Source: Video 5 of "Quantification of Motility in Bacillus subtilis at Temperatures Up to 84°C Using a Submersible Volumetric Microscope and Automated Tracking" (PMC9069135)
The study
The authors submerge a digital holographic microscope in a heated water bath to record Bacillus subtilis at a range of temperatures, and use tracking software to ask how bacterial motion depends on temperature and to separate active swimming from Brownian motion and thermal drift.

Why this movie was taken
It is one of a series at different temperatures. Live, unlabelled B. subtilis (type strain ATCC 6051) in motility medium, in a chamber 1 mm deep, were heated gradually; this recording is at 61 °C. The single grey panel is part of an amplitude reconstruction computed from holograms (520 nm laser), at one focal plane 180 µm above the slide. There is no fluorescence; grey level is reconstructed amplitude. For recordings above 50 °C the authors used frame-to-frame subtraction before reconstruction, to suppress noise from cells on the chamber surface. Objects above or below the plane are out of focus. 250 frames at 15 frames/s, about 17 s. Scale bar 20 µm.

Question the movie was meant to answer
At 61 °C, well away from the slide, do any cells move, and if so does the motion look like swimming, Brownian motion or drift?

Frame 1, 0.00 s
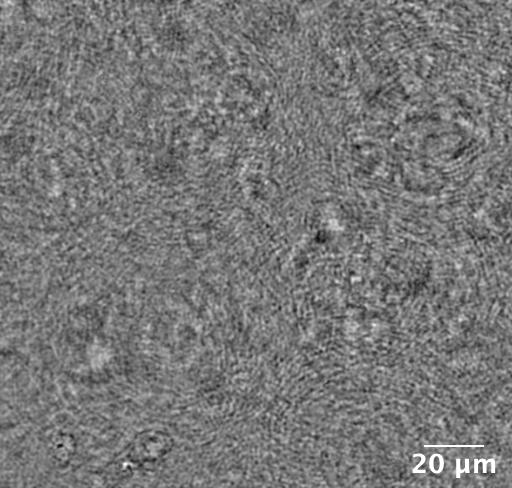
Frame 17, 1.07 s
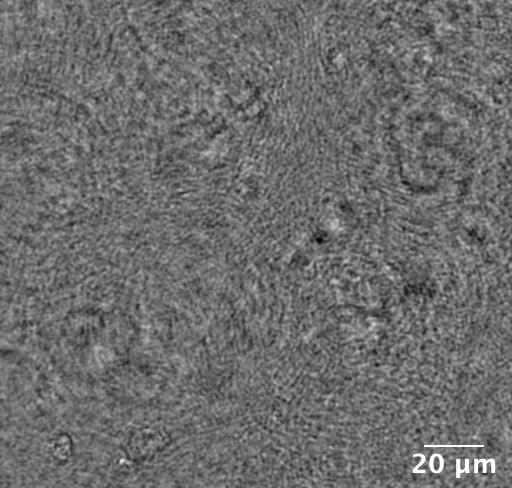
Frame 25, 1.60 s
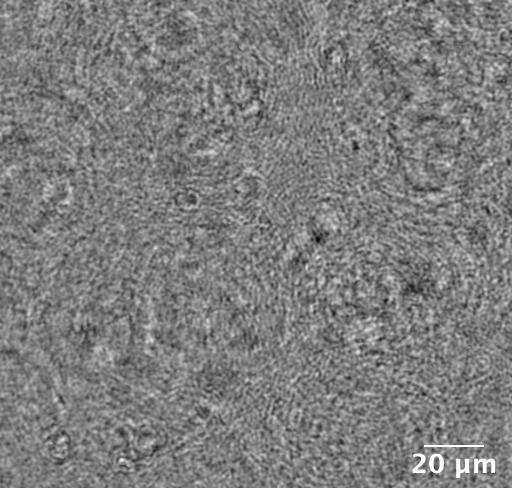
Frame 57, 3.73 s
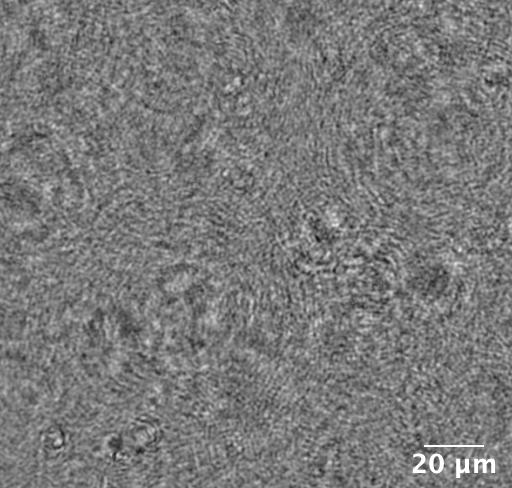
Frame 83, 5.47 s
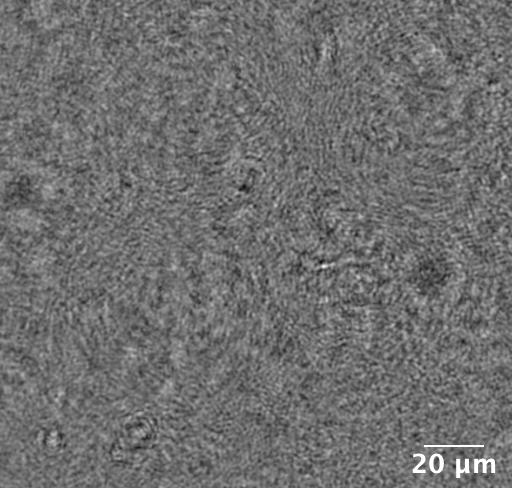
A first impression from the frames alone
Drift direction appears to sort with focus: near-focus passive bodies go left, diffuse bodies go right. Seen in frames: the lower-left pair and the top body creep left and slightly up throughout, about 1 µm/s. Several diffuse dark patches creep the other way. The one right of centre moves up and right. A faint one at the lower centre can be followed from about 1.4 s to the end and moves right by roughly 25 µm. A third, beside the top body, separates from it from about 10 µm at 11.3 s to about 18 µm at 14.2 s. The last case matters because opposite drifts occur almost side by side, so a difference between regions explains it poorly and a difference in depth explains it better. Inference: a layered convection counterflow in the 1 mm chamber, with the flow reversing within the depth that one plane can detect. The notes mention only the right-of-centre patch as an opposite drifter, and treat the lower-centre patch as a late arrival. A single-plane drift correction would be wrong for cells at other depths.

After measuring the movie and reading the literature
Heated bacteria drift oppositely, sorted by focus
In one movie of bacteria heated to 61 °C, sharp objects near the displayed plane creep left while blurred objects, which computed refocusing places more than about 100 µm away, creep right; whether this is heat-driven flow or a moving chamber is not settled.

Three things could not be tested. The raw holograms are needed to say which side of the plane a body lies on, a mark on the glass is needed to separate flow from a moving chamber, and beads or a changed gradient are needed to test convection. One test came out against the stronger claim: once detection size is controlled, drift no longer varies smoothly with refocus distance (rank correlation 0.13). What survives is a split into two groups.

The split is clear. Fine detections go mainly left and coarse ones right (21 to 4, against 1 to 16). Without tracking, the movie correlated with itself four seconds later contains two velocities, about (-0.6,-0.8) and (+1.6,+0.1) µm/s, both present in every quadrant and both halves. Every body the first reader named behaves as described.

Depth was estimated by treating each frame as an in-line hologram. After removing repeats, 34 tracks remain: 8 of 8 beyond 120 µm go right, and 18 of 25 within 60 µm go left; 7 near ones go right. Because blurred bodies are found by large filters, the focus was retested with one fine filter at all distances. A sharp deep focus above 95% of random positions was found for 7 of 8 far right-movers, and 13 of 13 tested near left-movers were sharpest near the plane. On the stricter deep-to-near ratio only 2 of 8 stand out. Synthetic objects were mostly recovered at the right distance whichever way they moved.

The cause is inferred. The authors describe convection from 60 °C, and their thermocouples show the bottom slightly warmer, but that difference alone seems too small to start convection in 1 mm, and a symmetric side-heated cell would reverse near mid-depth. A slide moving under the camera remains a serious rival: half of the far bodies focus near the stated 180 µm to the slide, and some peak widths look rigid. Unequal speeds and bodies beyond 240 µm speak against a single rigid layer.

An opposed pair of drifts recurs in the 66 °C projection, and was not resolved at 44 °C, 84 °C or in killed cells at 84 °C: 1 of 4 movies.

The nearest known report is the source paper, which mentions multiple drift planes in killed cells at the highest temperatures but gives no direction or depth in the figures opened. Heat-driven flow mapped by holography is known. The addition is modest: a warning that 'against the drift' needs a depth attached.

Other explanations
1. Chamber or slide moving right under the camera, right-movers being on or near the glass 180 µm below: about 30%. FOR: in 3D refocusing 4 of 8 far tracks lie at 160-184 µm, near the stated 180; Methods mention non-stationary cells on the chamber surface; the right-hand peak width does not grow with lag in Video 6 (9-10 px) or in the main coarse band (about 24 px, lags 45-90), as for a rigid layer. AGAINST: the main 5-8 px right-hand peak does widen, 16 to 21 px; 20 of 22 coexisting far pairs change separation by more than 3 µm, from fitted velocities; far tracks run 1.4-2.9 µm/s and 3 of 8 focus at 240-304 µm. But among the 4 at 160-210 µm the spread is only 0.36 µm/s, so a rigid sub-group is not excluded.

2. Large or clumped objects near the plane, blurred by nature rather than by distance: about 10%. The size-controlled correlation allows it; the fixed-filter refocusing speaks against it in 7 of 8.

3. Regional flow or an in-plane vortex: under 5%; both velocities occur in all four quadrants and side by side at the top body.

4. Subtraction or tilt artefact: about 5%; would not give two steady opposite displacements over 8-16 s (inference).

5. Swimming: under 3%; 1-3 µm/s, steady and shared, against 14-38 µm/s for swimmers at 61 °C (Table 1).

Rivals 1 and 2 can coexist with partial depth sorting, so the figures do not sum to one.

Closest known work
Nearest: PMC9069135, the source itself (passages and figures opened). Same: convection from 60 °C and multiple drift planes at the highest temperatures, in killed cells. Left as new: direction, speed and approximate separation of two opposed groups in one live 61 °C movie, and an opposed pair at 66 °C.

PMC8012589 (passages opened): off-axis holography and 3D tracer tracking of heat-driven flow against depth, including weaker opposite flow around the heated region. Same kind of physics and method; differs in local laser heating and tracers.

PMC6906453 (passages opened): thermal convection across a 400 µm gap carrying vesicles. No holography or bacteria.

PMC4728210 (passages opened): earlier submersible holographic microscope; sample drift in most recordings, swimmers recognised partly by swimming 'upstream'. No depth reversal in the passages read.

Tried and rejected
Graded speed-depth relation: dropped, because it vanishes when detection size is controlled (partial 0.13-0.14). The velocity drift with refocus distance in a check is kept only as suggestive, since out-of-focus bodies leak into every plane. The first count of 64 tracks included repeats of the same bodies and was cut to 34. Global kurtosis focus search: ambiguous, mirrored controls gave similar curves. Blind velocity-depth search: only 7 and 4 bodies, second window not significant (p=0.37). A first refocusing script returned nothing and was rerun on every third frame. Rigid-layer peak-width test: mixed. Sign of depth: not recoverable from amplitude.

